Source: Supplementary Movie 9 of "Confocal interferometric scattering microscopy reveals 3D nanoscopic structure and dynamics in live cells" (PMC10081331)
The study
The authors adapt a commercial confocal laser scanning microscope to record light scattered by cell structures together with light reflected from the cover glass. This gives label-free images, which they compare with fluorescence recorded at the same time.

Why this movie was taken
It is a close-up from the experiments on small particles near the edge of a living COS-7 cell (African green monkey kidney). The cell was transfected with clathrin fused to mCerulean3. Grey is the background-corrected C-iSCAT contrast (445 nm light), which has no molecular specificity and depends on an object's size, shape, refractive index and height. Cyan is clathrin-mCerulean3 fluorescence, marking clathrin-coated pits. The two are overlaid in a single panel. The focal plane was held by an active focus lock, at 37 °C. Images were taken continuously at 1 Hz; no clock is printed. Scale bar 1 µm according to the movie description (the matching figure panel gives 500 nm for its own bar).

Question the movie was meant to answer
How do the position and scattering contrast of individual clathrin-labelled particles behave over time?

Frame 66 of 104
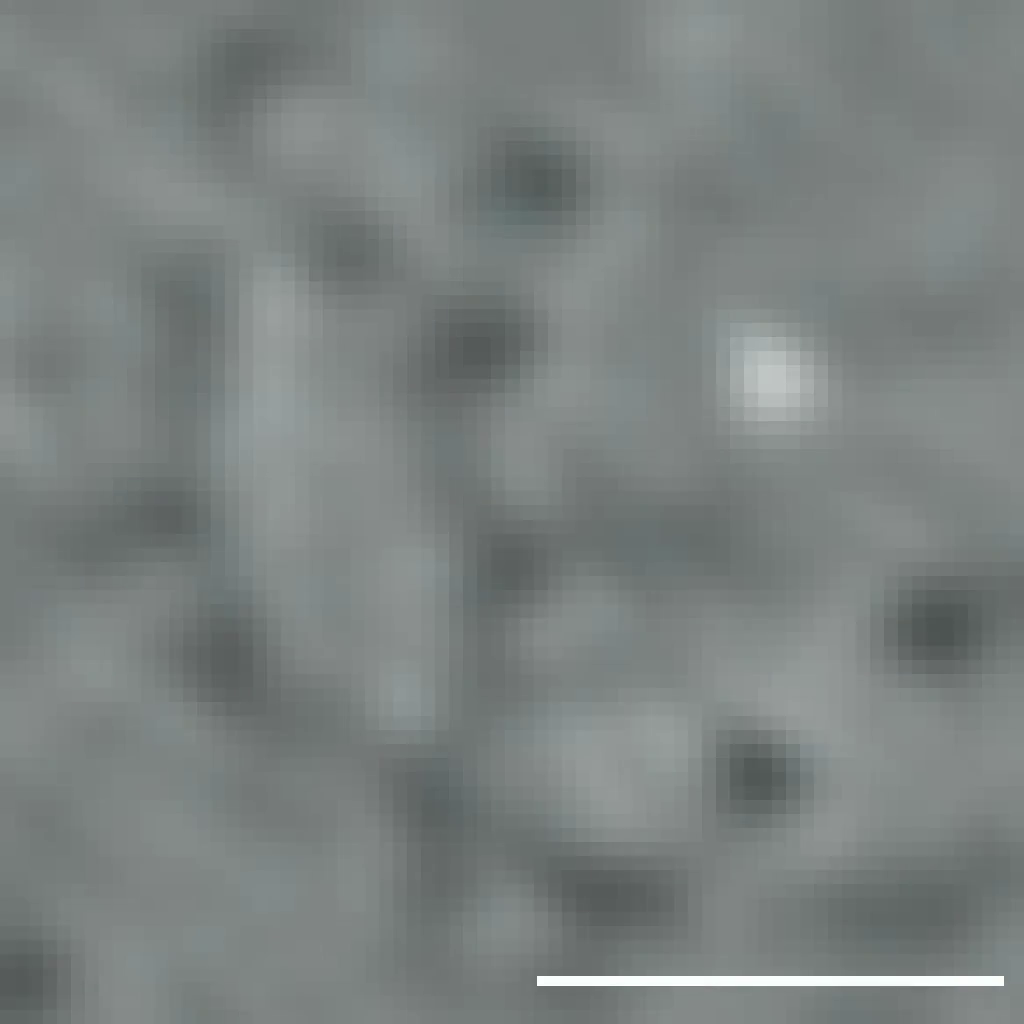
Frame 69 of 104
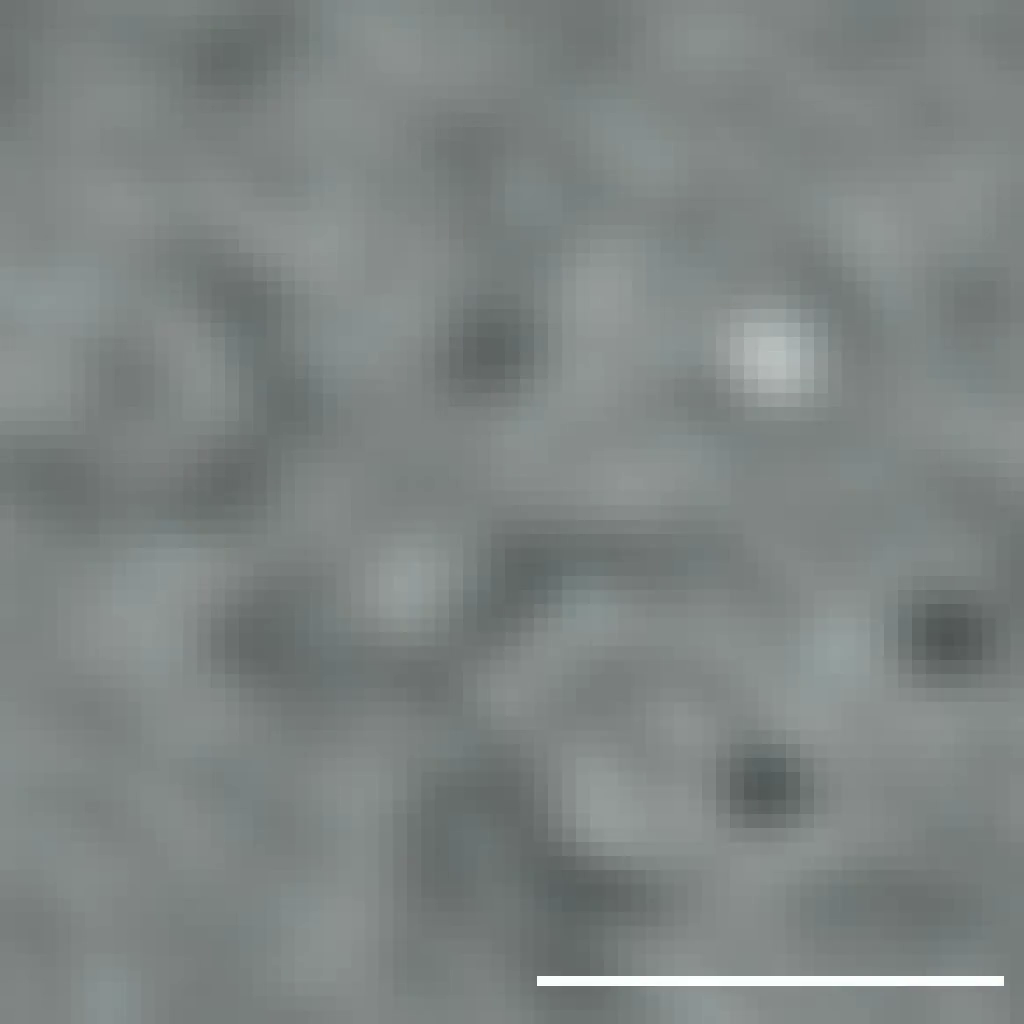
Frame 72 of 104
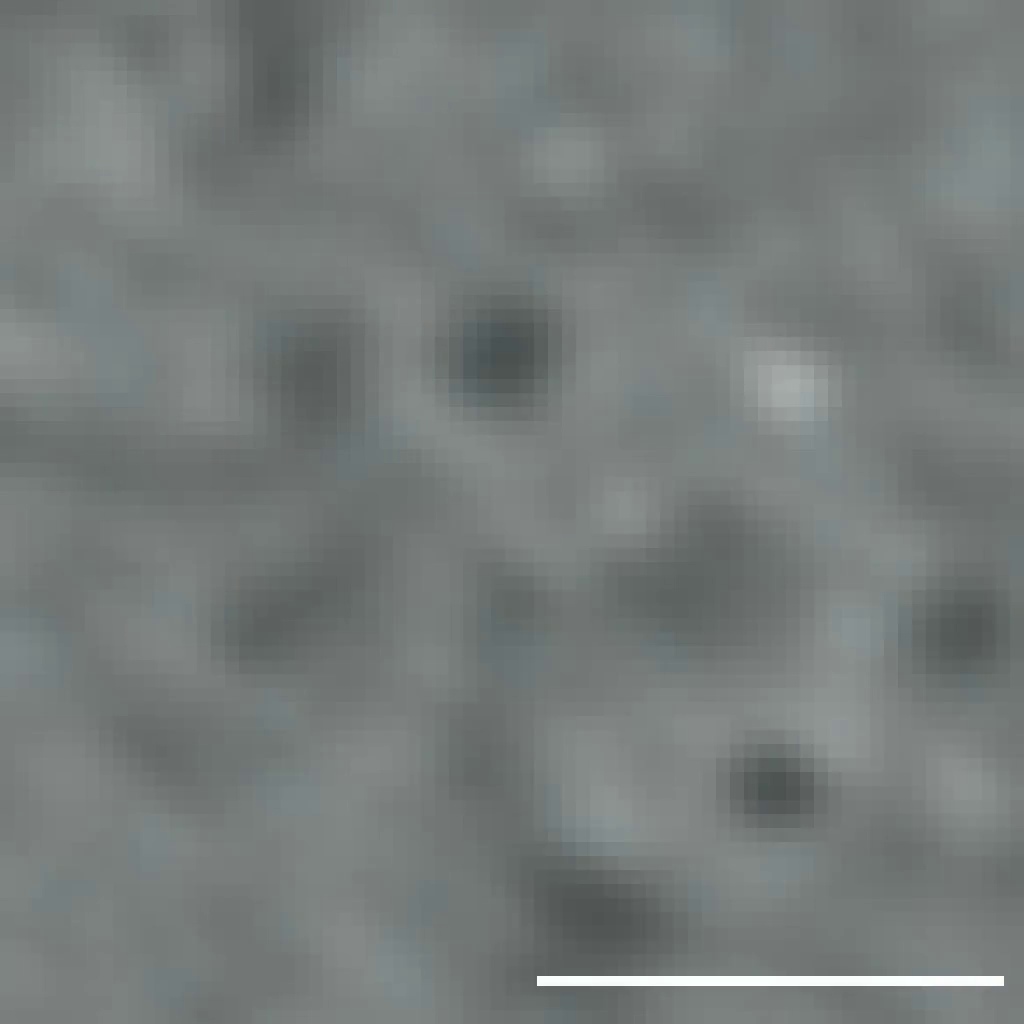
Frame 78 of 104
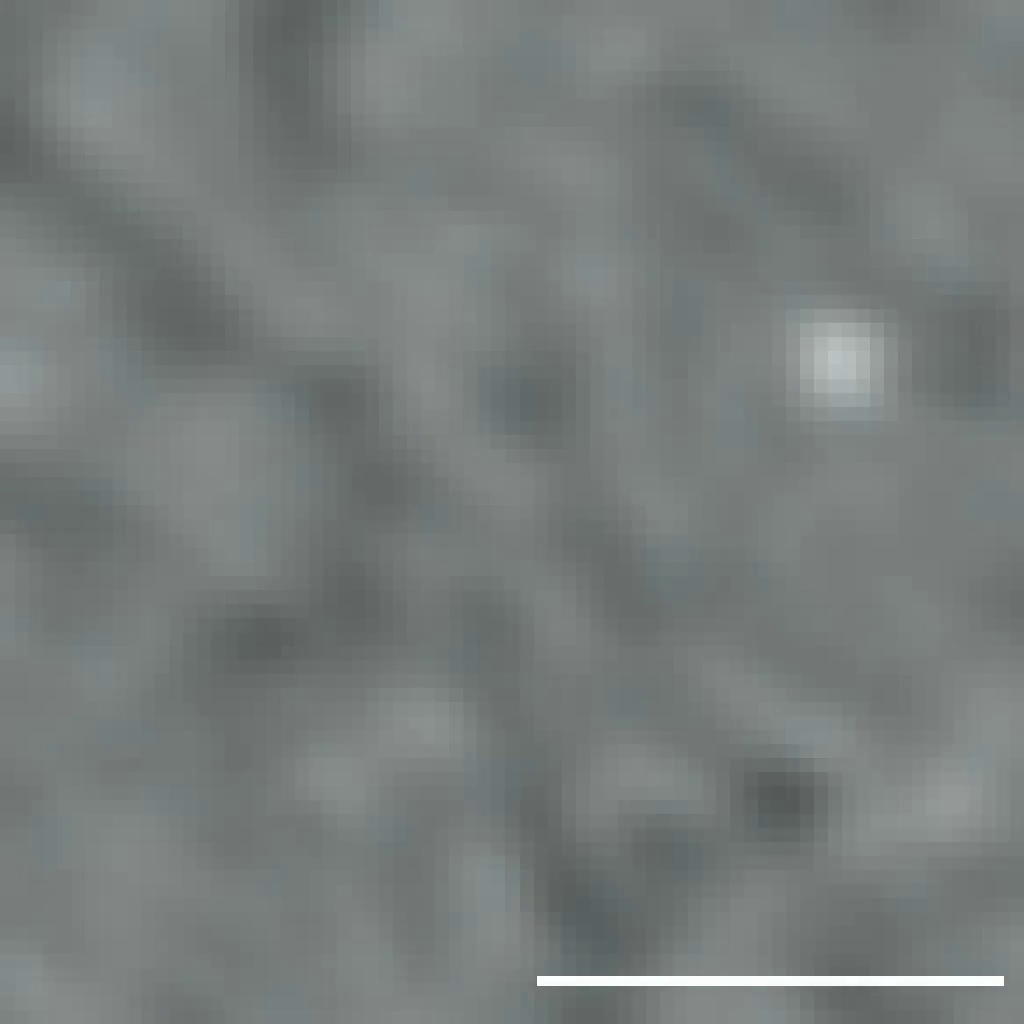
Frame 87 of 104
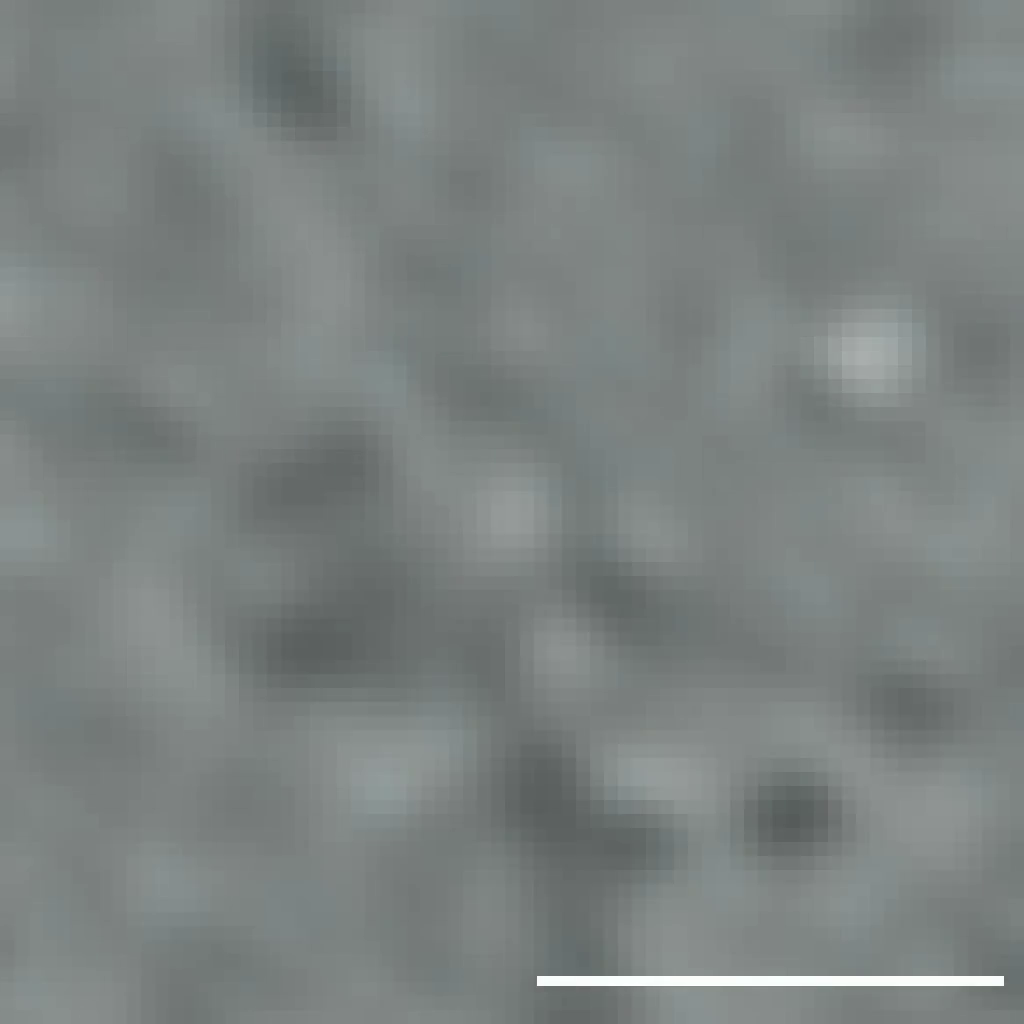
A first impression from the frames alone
Two dark particles fade, turn bright at almost the same place, then vanish within seconds. Seen: the topmost particle is dark at frame 68, blank at 69, bright within tens of nanometres at 70-71, pale at 72 and gone by 73. The second pales over frames 76-78, is bright at essentially its frame-77 position by 79-80, and is gone by 83. Known: interferometric contrast reverses when a scatterer changes height by about a quarter wavelength in the medium, roughly 80 nm at 445 nm. Inference: each may be one vesicle moving axially at tens of nm per second, as after scission. Two similar sequences make chance replacement by a different bright vesicle less attractive, but do not exclude it. If true, contrast reversal could be a label-free sign of a vesicle leaving the glass-facing membrane.

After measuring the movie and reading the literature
Dark particles flip bright, then vanish: already reported
Two dark particles near the edge of a living cell fade, turn bright at almost the same spot and disappear within seconds; the authors already show one of the two and read it as a clathrin-coated pit moving in height, and such flips are rare and not clearly more frequent than chance replacement.

A confocal interferometric image shows a small particle as dark or bright according to the phase of its scattered light, hence partly its height. The first reader saw two dark particles turn bright in place and vanish. Two of two are in the pixels. The upper stays near -17% contrast to frame 68, is lost at 69, reaches +18% at 71 and is gone by 73; the lower fades from -23% at 74 to -12% at 78, reads +16 to +29% over 79-82 and is gone at 83. The first bright spot lies 16-17 nm from the last well-fitted dark centre in both, although the upper one is about 80 nm away a second later.

The decisive tests cannot be run here: faster imaging across the null, two wavelengths, a live clathrin label and a dynamin block. The population count, which could be run, does not clearly support the claim. In Movie 8, 9 of 196 dark tracks end in a bright spot against 4.6 expected at displaced sites, but stricter or different settings give no excess. In Movie 6, a separate recording, it is 4 of 591 against 14 expected, a deficit. By eye, 4 and 2 of these look clean. A third particle flips the reverse way, bright to dark, at frames 93-96.

For a single moving particle stand the lower one's graded fading, the close positions, and the absence of any strong bright spot approaching in the plane. Focus and display are excluded: a neighbour stays dark and wide-field contrast is flat. I put axial movement of one particle at 70% for the lower and 55% for the upper; arrival of a second particle remains the main rival.

What moves it is untested. Clathrin signal is at noise by frame 10. The lower particle tracks back to the labelled pair; the upper was followed only to about frame 18, after bleaching, so nothing shows it carried clathrin. Scission is inferred for either.

The source paper already has the core. Fig. 5d arrows the lower particle to 75 s, its legend says 'contrast inversion of a clathrin-coated pit', Fig. 5e plots a drop of about 80 nm, and the text calls it a translocation within 3 s consistent with endocytosis. The upper flip is visible, unmarked, in the 66 s panel. Fluorescence work had already followed coats moving inward.

Verdict: a true observation, probably axial movement, already in the paper. What is left is an unremarked second example and a caution: such flips are rare, not reliably above chance, and not one-way.

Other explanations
1. The dark particle leaves and a different bright one appears, for instance from above. About 22% for B, 37% for A. For: 1 Hz sampling; A drops out in one frame and its bright spot shifts about 80 nm between 70 and 71; 45-67 bright spots per frame in the tested area of Movie 8; population rate not robustly above displaced sites. Against: 16-17 nm position match, B's graded fading, no strong bright spot approaching in the plane. Arrival along the optical axis is not excluded.
2. Focus, rescaling or splice artefact. Under 3%. Against: neighbours and global contrast unchanged.
3. A tubule or changing background over a particle. About 5%. Several Movie 8 and 6 hits are clearly this. A and B are round, isolated, 130-270 nm wide.
4. Not exclusive of the best explanation: axial movement is real but not endocytosis (membrane undulation, motor transport, endosome). Not excluded. A was followed back only to about frame 18, after the label had bleached. The reverse flip at 93-96 shows sign changes are not one-way.

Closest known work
Nearest: PMC10081331 (source, opened): same movie, same particle B, same inversion, same axial/endocytosis reading. What is left as new is only A's flip, the reverse flip and the chance-rate count.
PMC8976038 (opened by passages): two-wavelength TIRF axial ratio of clathrin coats in COS-7, axial change linked to internalisation; fluorescent and population-scale, no label-free sign flip.
PMC2731173 (opened by passages): clathrin plaques move abruptly inward at the end of life (last 10-20 s), coated pits steadily, by TIR/wide-field ratio; same departure from glass, different method.
PMC10645962 (opened by passages): iSCAT cargo tracking in COS-7; matched passages show no dark-to-bright inversion of pits.
PMC11544927 (abstract only): 3D iSCAT tracking of nanoparticles.

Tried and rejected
Unrotated template search for Movie 9 in Movie 8 failed, r below 0.45; solved with the rotation read from Fig. 5c. Population enrichment over displaced sites, other times, time-reversed and bright-to-dark controls: no robust excess, and a deficit in Movie 6; an earlier draft wrongly listed the Movie 6 count as support. Before-start control: 2 of 191 (Movie 8), 1 of 588 (Movie 6); lower than after track ends, but few events. Clathrin fluorescence at the flips: not measurable, bleached. Scale: Movie 9's 1 µm bar agrees with Fig. 5d's 500 nm bar relative to the field; the registered Movie 8 pixel is about 29.6 nm, so its described 10 µm bar is about 5 µm (computed).

